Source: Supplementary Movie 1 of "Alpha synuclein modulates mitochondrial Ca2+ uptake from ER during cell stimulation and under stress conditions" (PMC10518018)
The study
The authors express human alpha-synuclein, a protein linked to Parkinson's disease, or variants of it in cultured cell lines with little or none of their own, and test what it does to calcium in mitochondria during stimulation and after toxin stress.

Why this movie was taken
It belongs to the basic stimulation assay; Supplementary Movie 2 is the empty-vector control. RBL-2H3 cells (rat mast cell line) were co-transfected with wild-type alpha-synuclein, which is not itself visible, and the mitochondrial calcium sensor mito-GCaMP6f (green, brighter when mitochondrial calcium rises). Cells were sensitised with anti-DNP IgE. Antigen (DNP-BSA, 1 ng/ml, a deliberately low dose) is added at 0 s; high-dose ionomycin (5 µM), a calcium ionophore used to calibrate the signal, is added later. Single confocal field, about 25 cells, 40x water objective, 37 °C. Printed clock runs from -18 s to 466 s, about 2 s per frame on average. Scale bar 50 µm.

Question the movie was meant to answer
Does mitochondrial calcium change in these cells after low-dose antigen, and if so when, by how much and in which cells?

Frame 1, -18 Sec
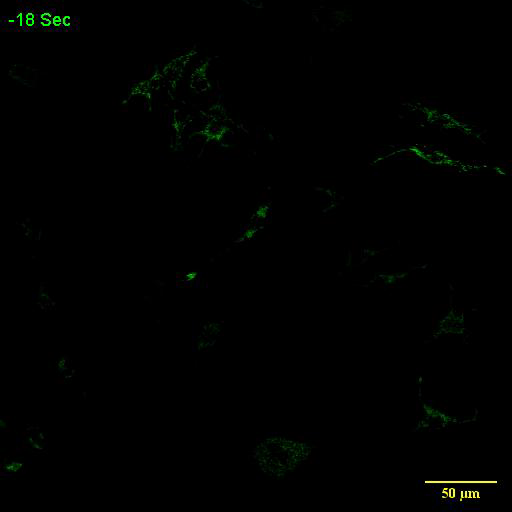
These mast cells are at rest, armed but not yet triggered: anti-DNP IgE sits on their FcεRI receptors, with no antigen to crosslink it for another 18 s. In mast cells generally, crosslinking activates Lyn and Syk, then PLCγ, which makes IP3. IP3 releases calcium from the ER, and the emptied store opens STIM1/Orai1 channels at the plasma membrane. Mitochondria close to these sources take up part of that calcium through the uniporter, pulled in by their membrane potential, which buffers the cytosol and can stimulate ATP production. A low antigen dose crosslinks few receptors, so this relay may fire weakly, late or only in some cells. The experiment asks whether mitochondria respond under that weak drive when α-synuclein is present.

Mito-GCaMP6f is dim in most cells, consistent with low resting matrix calcium. It outlines threads running into the processes of the spindle-shaped cells, and finer puncta around a dark, probably nuclear, area in a broad, rounded cell. A few cells are brighter, but a single-wavelength sensor cannot separate higher calcium from more sensor or better focus, so each cell must be judged against its own baseline. α-Synuclein is unseen, and its level in each cell is unknown.

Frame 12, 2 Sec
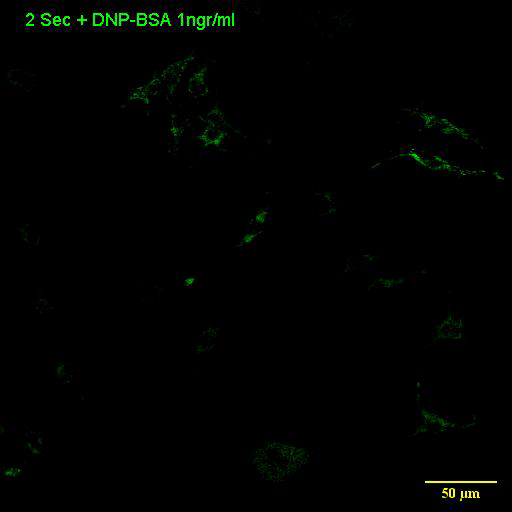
The mast cells' mitochondria are still at resting calcium: antigen has only just been added, and no cell has brightened above its own baseline. Mito-GCaMP6f held steady from -18 to -6 s, so there is no visible spontaneous matrix calcium activity in that short window. Two seconds is probably too little for 1 ng/ml DNP-BSA to mix, reach the cells and crosslink enough IgE-bound FcεRI. In RBL cells generally, the calcium rise follows antigen after a lag that lengthens at low dose, often to tens of seconds or more.

The signal drops across the field at -4 s and is mostly back by 2 s, but this is unlikely to be mitochondria losing calcium. The thin mitochondria-filled processes vanish while thicker perinuclear parts of some cells remain, and the same networks then return slightly displaced, as expected if adding the solution briefly shifted focus. The baseline should therefore be taken before -4 s.

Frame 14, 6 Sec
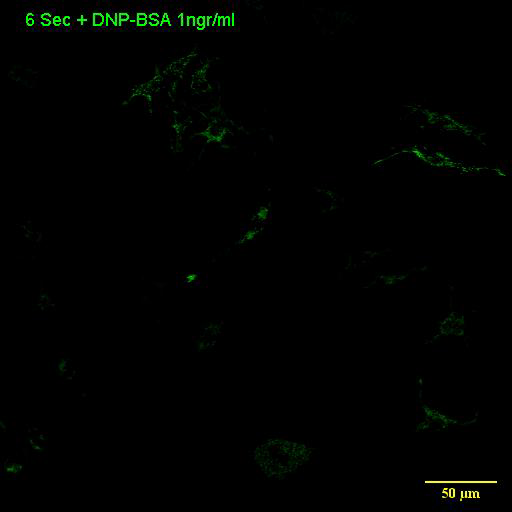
The mast cells' mitochondria still show no antigen response 6 s after DNP-BSA: no cell has brightened clearly above its pre-addition level. FcεRI crosslinking may already have begun, but any signal passing through Syk and PLCγ has not produced a detectable rise in matrix calcium.

Mito-GCaMP6f almost disappears from most cells at 4 s and is back at 6 s, which again points to focus rather than calcium leaving the matrix. Cells across the middle of the field vanish together, while the broad rounded cell stays visible. A neighbouring spread cell loses its long processes and shows a compact, probably perinuclear, group of mitochondria instead, as expected from an optical slice higher in the cell. Mitochondrial calcium efflux, mainly through sodium/calcium exchange, would be unlikely to empty and refill so many cells within 4 s. Brief dips around the addition should therefore be left out when timing the response.

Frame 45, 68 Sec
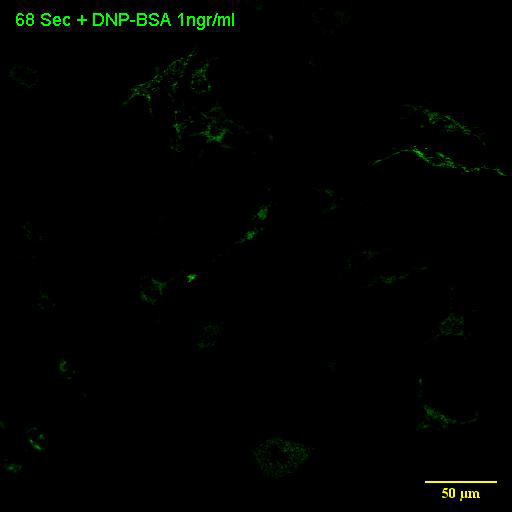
Mitochondria in a few mast cells begin to load calcium about half a minute after antigen, while most cells stay at their own baseline. In the clearest responder, beside the compact bright cell, mitochondria were almost undetectable at 6 s. Mito-GCaMP6f rises there in two steps, at 34-38 s and again at 54-58 s, each finished within about 4 s and each giving roughly half the final level, which then holds around a dark, probably nuclear, area. A small rounded cell near the lower left edge doubles at 46-48 s, a faint ring-shaped cell at the upper left rises by about half near 44 s, and a rounded cell above the first of these starts at 66-68 s.

A focus shift is unlikely, because the adjacent bright cell and the spindle-shaped cells hold steady. The staggered onsets fit weak FcεRI crosslinking, with each cell probably reaching the threshold for IP3-driven ER release at its own time. The sensor responds quickly, so fast steps between flat levels suggest brief bursts of uniporter uptake, each followed by a balance between uptake and efflux, perhaps with store-operated entry supplying the calcium. Differences in receptor occupancy or α-synuclein level could explain who responds, but neither is visible.

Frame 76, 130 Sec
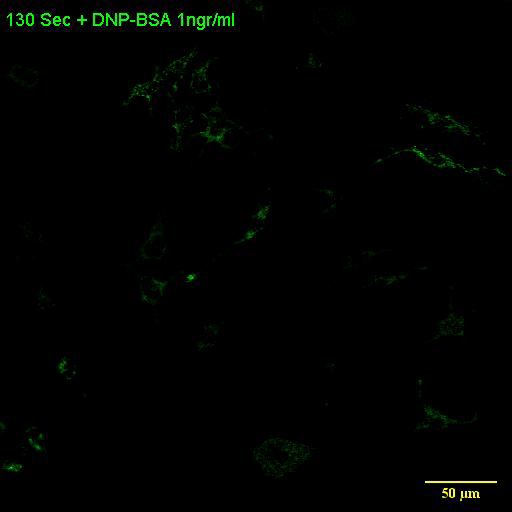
More mast cells join the response between about 80 and 130 s, while the early responders hold their mitochondrial calcium up. The cell just above the first clear responder was barely detectable at 68-72 s; its mito-GCaMP6f signal steps up at 88-92 s as a ring around a dark, probably nuclear, area and gains a little more at 110 s. A cell cut off by the upper edge steps up at about 88 s, and a distant cell just below that edge at 100-102 s, after which it keeps climbing. At lower left, the bright cell at the edge steps up near 80 s and again near 96 s, and the rounded cell that began at 68 s takes a second step at 82-84 s.

Neighbouring networks stay in place without a matching rise, so focus drift is unlikely. Late, scattered onsets fit each cell reaching its own FcεRI signalling threshold. A mediator such as ATP could have helped recruit the adjacent cell, but would less easily explain the distant ones.

The first responder's plateau, now over a minute long and level, suggests continuing uniporter uptake balancing efflux, probably fed by store-operated entry. Second steps in several cells suggest that release or entry can be renewed before the first load is cleared. The spindle-shaped cells still show no rise; ionomycin will test whether their sensor has room to brighten.

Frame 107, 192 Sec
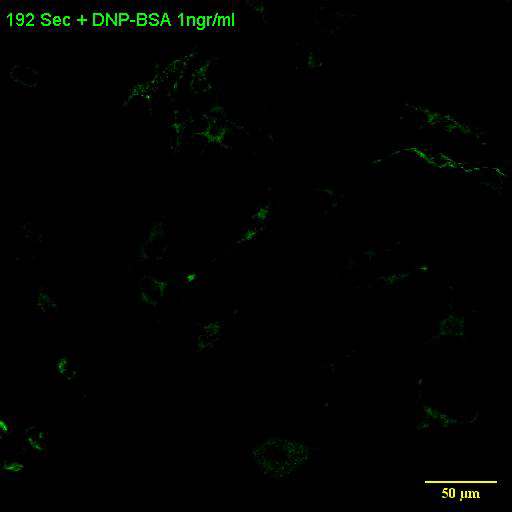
Mast cells are still being recruited one at a time more than two minutes after antigen, and the late responders load their mitochondria in the same quick steps as the first cell. The cell cut off by the left edge of the field makes a small step at about 120 s and then jumps roughly fivefold at 142-146 s, drifting up a little further until about 180 s. A faint cell well to the left of the first responder triples at 164-168 s, and another, below and right of it, doubles at 184-188 s.

Jumps completed in about 4 s, at such different times, suggest sudden bursts of IP3-driven ER release near mitochondria once weak FcεRI signalling reaches threshold. The order does not form a simple wave, since cells between these recruits responded earlier; this argues against one spreading mediator as the sole cause. In RBL cells generally, antigen often drives oscillating cytosolic calcium (PMC4133723), and in RBL-1 cells given a leukotriene such oscillations pass into the matrix (PMC4086884). No cell here oscillates visibly; their loaded mitochondria stay loaded.

The first responder, the cell above it and the rounded lower-left cells all hold their plateaus, so calcium supply and efflux remain matched. The spindle-shaped cells remain near baseline.

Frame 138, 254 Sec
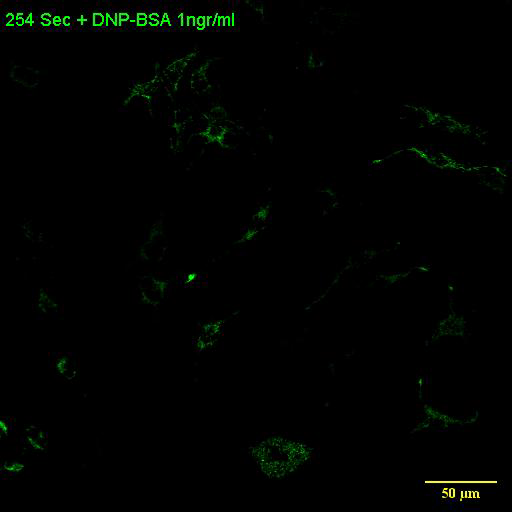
Two mast cells now load their mitochondria in abrupt steps, more than three and a half minutes after antigen. The broad rounded cell had stayed at baseline until 216 s. Its mito-GCaMP6f signal then rises about 2.5-fold by 222 s, in puncta all around the dark, probably nuclear, area, and remains level at 254 s. The cell below and right of the first responder, already recruited by 188 s, doubles again at 226-230 s and also holds it.

Smaller steps follow elsewhere. A faint cell at the far left gains more than half at about 230 s, and the branched cell near the right edge nearly half at 244-248 s, in its cell body as well as its upper process. The cells step at different moments, so each probably crosses its own threshold. A whole-network rise suggests calcium released or entering throughout the cell, with uniporter uptake then balancing efflux. The second step could be renewed IP3-driven release or stronger store-operated entry.

The compact bright cell brightens by about half in one step at 246-248 s. Thin processes become clearer in several other cells from about 204 s without matching rises in their cell bodies, and some clustered cells gain about a quarter near 244 s; a slight focus change could explain these, so I would not count them as responders.

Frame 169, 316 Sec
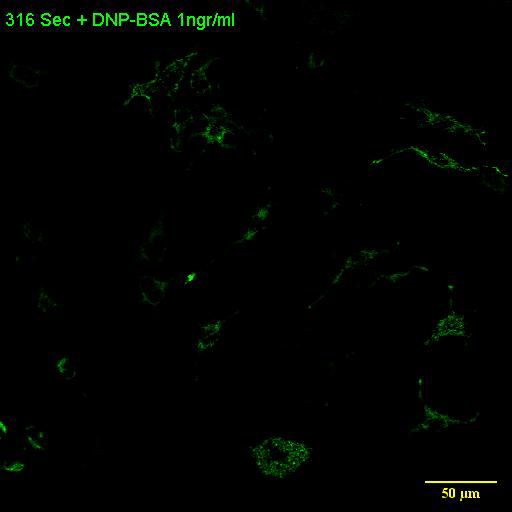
Low-dose antigen is still recruiting mast cells more than four minutes on, and cells that have already responded add further calcium. In the roughly triangular cell near the right edge, which made a small step at about 224 s, mito-GCaMP6f rises about 2.5-fold at 264-268 s across the network and stays high. The faint elongated cell above and to its left follows at 276-280 s; its cell body brightens along with its process, so this is more than a focus change. An elongated shape therefore does not prevent a response, although the brighter spindle-shaped cells still show no clear whole-cell step.

A diffusing mediator could link these two cells, but the thin cell lying between them rises by only about a third, so independent threshold crossing remains more likely.

The broad rounded cell leaves its first plateau and steps up by nearly 40% at 310-312 s, and the branched cell takes a second, smaller step at about 290 s. These repeats suggest renewed release or stronger entry on top of mitochondria still holding their first load. The first responder and the twice-stepped cell below it stay within about 5% of their plateaus. Loss is evident only in the faint far-left cell recruited at 164-168 s and slightly in the cell cut off by the left edge, where efflux, probably through sodium/calcium exchange, may exceed uptake, though slight defocus could contribute.

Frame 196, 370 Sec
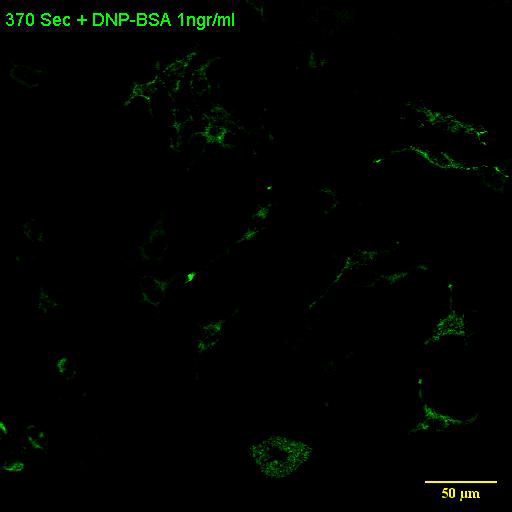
Recruitment of mast cells has nearly stalled five to six minutes after antigen, and most responders now hold a steady level of mitochondrial calcium. The main new rise is a third step in the branched cell below the triangular one: mito-GCaMP6f gains about half in its cell body at 316-320 s and stays up through 370 s, nearly three times its level before its first step. The triangular cell and the broad rounded cell hold steady alongside it, so a field-wide focus shift is unlikely, though a local change in this cell's height could contribute.

The broad rounded cell's mitochondria have now been loaded for about two and a half minutes, the last minute at their higher level. That probably needs continuing calcium supply, most likely store-operated entry, with uniporter uptake matched by efflux. The first responder and the cell above it remain almost level about five minutes after loading, whereas the cell cut off by the left edge and the faint far-left cell keep falling slowly.

A process tip above the central elongated cell becomes bright by 320 s without its cell body rising, so mitochondrial movement or focus is likelier than a response. The upper spindle-shaped cell brightens severalfold at its far end and by about a third in its body by 332 s, which could be a weak response or a focus change; the lower one stays near baseline. Ionomycin is still to come.

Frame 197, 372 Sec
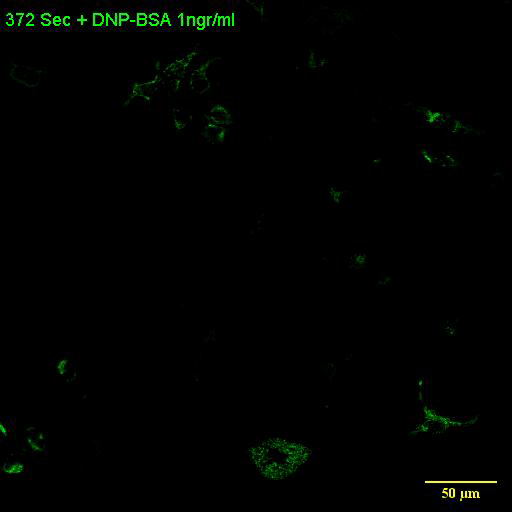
The mast cells' mitochondria have probably not lost their calcium, although mito-GCaMP6f disappears from many cells within 2 s. The compact bright cell, the first responder and its neighbours vanish together, and the triangular cell shrinks to a few puncta. The broad rounded cell, the branched cell and the lower-left cells keep their plateaus.

The change in anatomy points to a higher optical slice. The spindle-shaped cells lose their long processes but keep mitochondria near the cell body, and a cell between them and the centre changes from a faint arc to a compact cluster. Sodium/calcium exchange would be unlikely to empty so many matrices this fast, and calcium loss would not rearrange the networks.

The same central cells dropped out when antigen was added, so this is probably the disturbance from adding ionomycin, though the label still names only DNP-BSA. No ionomycin-driven rise is visible yet, and the pre-ionomycin level should be read at 370 s or earlier.

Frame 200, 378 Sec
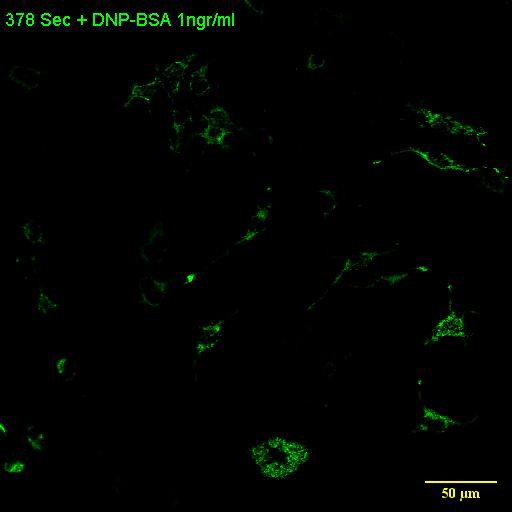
The mast cells' mitochondria had kept their calcium. Mito-GCaMP6f returns by 374 s in the first responder, the compact bright cell and the triangular cell, together with the long processes of the spindle-shaped cells. Whole networks and their anatomy come back within 2 s, which supports a focus disturbance rather than calcium leaving and re-entering so many matrices.

Between 376 and 378 s the triangular cell, the twice-stepped cell and the broad rounded cell brighten. The broad rounded cell is the most interesting, because it stayed visible throughout the disturbance, but its outline also changes slightly, so the optical slice may still be settling. The upper spindle-shaped cells dim at 376 s and recover at 378 s, so their change is no more than flicker.

If ionomycin has been added, these could be the first signs of uniporter uptake as it releases ER calcium and promotes entry. A sustained rise, especially in cells that ignored antigen, is needed to tell.

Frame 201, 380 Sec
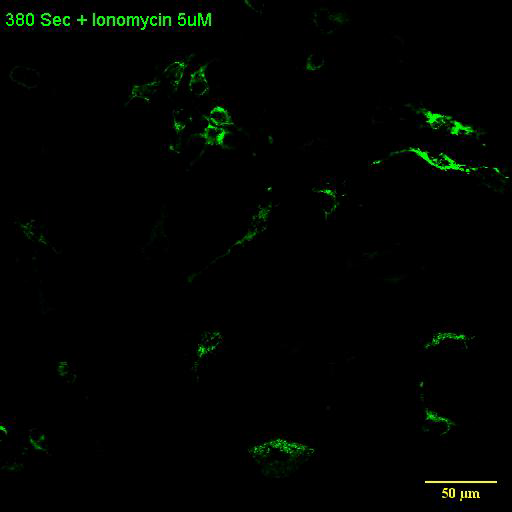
The spindle-shaped mast cells that barely responded to antigen now load their mitochondria abruptly, as the label switches to ionomycin. Their mito-GCaMP6f signal more than doubles within 2 s, and the lower one keeps the same course and nuclear gap, so a calcium rise is more likely than focus alone. These cells therefore had working sensor with room to brighten; their weak antigen response was not saturation. Several clustered cells toward the upper edge also brighten, including the stacked pair. Ionomycin bypasses FcεRI by carrying calcium across membranes and emptying the ER, so the uniporter probably sees a sudden high cytosolic load.

Cells across the middle, including the first responder, vanish together, while the triangular and broad rounded cells lose parts of their networks. That again suggests a changed optical slice, so the rises at 378 s remain unconfirmed. The "compact bright cell" may instead be a process ending: the central elongated cell's process now runs continuously to its position.

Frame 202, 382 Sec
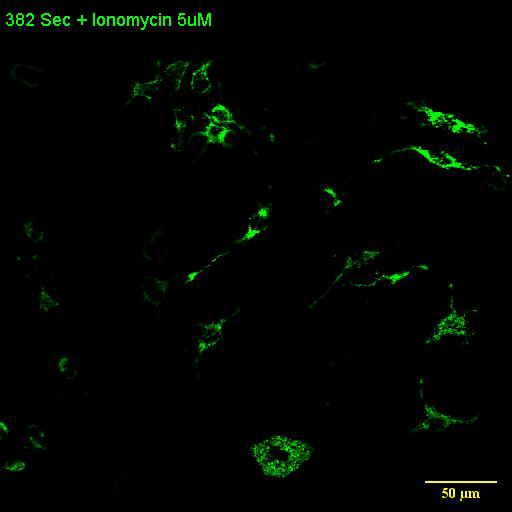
Most mast cells now show an ionomycin response, so the rises first seen at 378 s were real and the spindle-shaped cells' jump was not a one-frame flash. The spindle-shaped cells and the stacked pair stay high even as the optical slice changes again. The broad rounded, triangular and twice-stepped cells come back into focus at about twice their 370 s levels, well above the plateaus antigen had given them. The central elongated cell is already more than three times brighter and the thin cell above the triangular one about five times. Because antigen responders also gain, their plateaus had used only part of the sensor's range. The ionophore is probably delivering calcium faster than sodium/calcium exchange can clear it from the matrix.

Some cells do not share this gain. The first responder and the cell above it return only near their former faint levels, and the branched cell exceeds its plateau by less than a fifth. Two cells near the upper edge meanwhile fade, as expected from a moved slice.

The central elongated cell's thin process again leads to the "compact bright cell", supporting its reinterpretation as a process ending filled with mitochondria.

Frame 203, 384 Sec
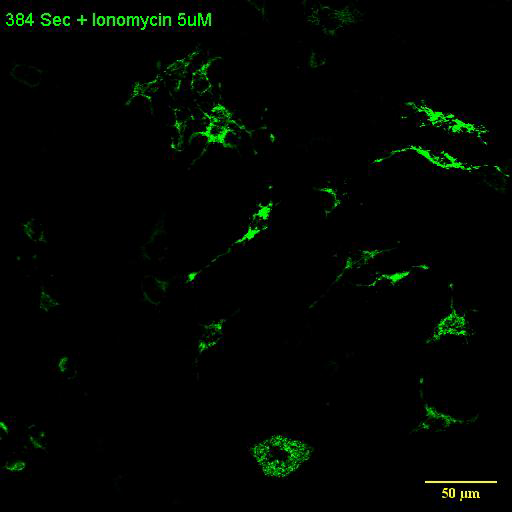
Ionomycin's calcium load spreads to its full extent across the mast cells, about 4 s after the spindle-shaped cells jumped, so ionophore-driven influx still matches or outpaces matrix efflux. Mito-GCaMP6f stays high in the spindle-shaped cells' bodies, at about three to four times their antigen level, and the lower cell's long process is bright again to its tip. The central elongated cell reaches about five times its earlier level on both sides of its dark, probably nuclear, gap, and an arc-shaped cell near the centre about six times. A network near the upper edge that antigen never raised becomes about ten times brighter. Gains this large in cell bodies are more than focus, although returning processes and the stacked pair's change from rings to spreading processes show that the slice is also settling.

The broad rounded and triangular cells hold at about twice their antigen plateaus. The first responder, the cell above it and the rounded lower-left cells, which loaded early after antigen, show no lasting gain over theirs. Their antigen plateaus may already be what ionomycin produces, because their matrix calcium or sensor was near its ceiling; an optical slice less well placed in them, or incomplete drug delivery, could also hide a rise.

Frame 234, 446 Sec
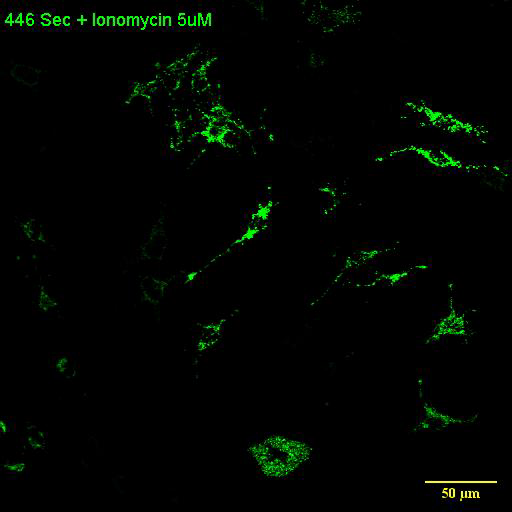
The ionophore's calcium load now appears to be changing the mitochondria themselves: they break up or bead while their matrix calcium stays high. The lower spindle-shaped cell's process holds a nearly continuous thread until about 404 s, looks beaded from 416 s, and by 446 s is a string of dots in its outer part, with pieces near the cell body still joined. The arc-shaped cell, the thin cells above the triangular one and the clustered cells toward the upper edge change similarly. The dots lie along the same tracks and are sharper than the threads they replace, so defocus is unlikely.

In other cells, ionomycin triggers fission through calcium-dependent actin assembly and Drp1 (PMC4755738), and matrix overload can also swell mitochondria. Either could act here; the resolution cannot separate true division from constriction.

Mito-GCaMP6f has fallen by only about a fifth in the spindle-shaped cells since 384 s and less in the central elongated cell, arguing against wholesale depolarisation and calcium release. The broad rounded and triangular cells remain close to twice their antigen plateaus. The first responder and the cell above it stay near theirs. Incomplete drug delivery explains this less well now, since neighbouring cells have plainly reacted; a ceiling already reached under antigen fits better.

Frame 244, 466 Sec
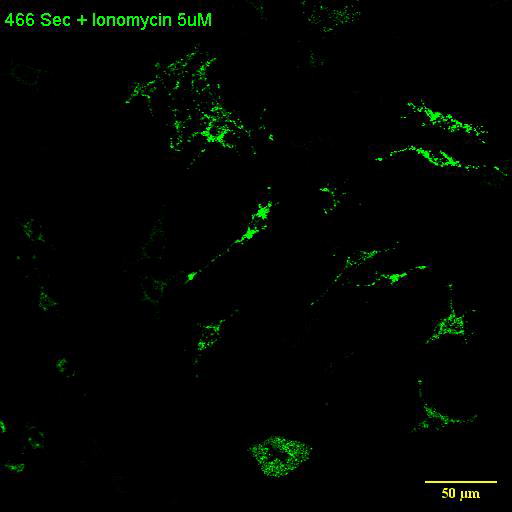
The mast cells' mitochondria have reached a near-steady state under ionomycin: calcium stays high in the spindle-shaped cells almost 90 s after their jump, with no collapse and no new responder. Mito-GCaMP6f has slipped by only about 5% in their cell bodies since 446 s, and by a fifth to a quarter since 384 s, so uptake and efflux are nearly balanced and the membrane potential is probably at least partly kept; bleaching could account for some of the slow loss. The beaded mitochondria do not visibly rejoin.

Ionomycin separates two kinds of antigen responder. The broad rounded, triangular and twice-stepped cells, recruited from about three minutes onward, still sit near twice their antigen plateaus. The first responder, the cell above it and the rounded lower-left cells, recruited in the first minute and a half, end near or slightly below theirs, so antigen alone may have brought them close to the sensor's working maximum.

Low-dose antigen thus raised mitochondrial calcium in more than half of the cells, with first rises scattered from about half a minute to about four and a half minutes after addition and added steps until nearly six, often in sustained steps. Whether α-synuclein shaped this needs the empty-vector control.

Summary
Antigen crosslinks IgE-bound FcεRI on these mast cells. In RBL cells generally, this drives IP3-mediated ER calcium release and store-operated entry, and mitochondria take up part of that calcium through the uniporter. Only mito-GCaMP6f is seen here, so the upstream steps are inferred.

Mitochondria stayed at resting calcium from -18 s through the first half minute after antigen. The first cell loaded in two steps at 34-38 and 54-58 s. Others followed singly: a lower-left and an upper-left cell near 45 s, more between 66 and 188 s, the broad rounded cell at 216-222 s, the branched cell in steps from 246 s, and the triangular and a faint elongated cell at 264-280 s. The broad rounded cell stepped again at 310 s and the branched cell at 316-320 s. Most held plateaus for minutes; only two left-side cells declined clearly.

Brief losses of signal around both additions were focus shifts. Ionomycin raised many cells from 378-384 s, most strongly the spindle-shaped, central and clustered cells. Their signal fell only slowly to 466 s, while mitochondria beaded in several cells from about 416 s.

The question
Largely answered for timing and for which cells. Mitochondrial calcium rose clearly after low-dose antigen in about 16 of 27 cells, asynchronously, with first rises from 34 s to about 280 s. The frames at -18, 130 and 370 s show this best. The lower spindle-shaped cell, the central elongated cell body and most clustered cells near the upper edge gave no clear response, although 380-384 s shows their sensor could brighten; the upper spindle-shaped cell is uncertain.

Size is known only relative to each cell. Most clear responders rose two- to fourfold by 370 s, and some came up from below the display's visible floor, so their fold change is not measurable. Cells that loaded within about two and a half minutes reached roughly the level ionomycin gave; most later ones reached about half of it. Over the whole field, antigen produced about a quarter of the ionomycin rise. Focus shifts and the single-wavelength sensor prevent calibration, and an 18 s baseline cannot exclude slow spontaneous activity. The movie supplied as the empty-vector control does not look weaker: by the same field-wide measure antigen gave about two thirds of its ionomycin rise, also in steps. Two single fields cannot settle α-synuclein's effect, but this pair on its own does not show more uptake with α-synuclein.

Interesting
First, many responders loaded in lasting steps of about 4 s, at least eight of them in two or three steps, rather than in visible oscillations. This could mean repeated threshold-triggered release on top of sustained entry. I am confident of the steps, but not of their cause. Imaging cytosolic and mitochondrial calcium together, then blocking Orai1 or the uniporter, would test it.

Second, antigen and ionomycin responses did not match: early responders gained nothing lasting from ionomycin, most late ones about doubled, and the spindle-shaped, central and most clustered cells, which barely answered antigen, rose strongly. Receptor number, uniporter capacity, sensor level or α-synuclein level could differ. I am fairly sure of the contrast, though optical slice changes contribute and few cells were seen. Staining the same cells for FcεRI-bound IgE and α-synuclein, with a ratiometric sensor, would help.

Third, mitochondria beaded under ionomycin while matrix calcium stayed high, suggesting constriction, fission or swelling without complete depolarisation. I am fairly sure of the beading. Higher-resolution imaging with a calcium-insensitive matrix marker and a potential dye, with and without Drp1 inhibition, would separate these.

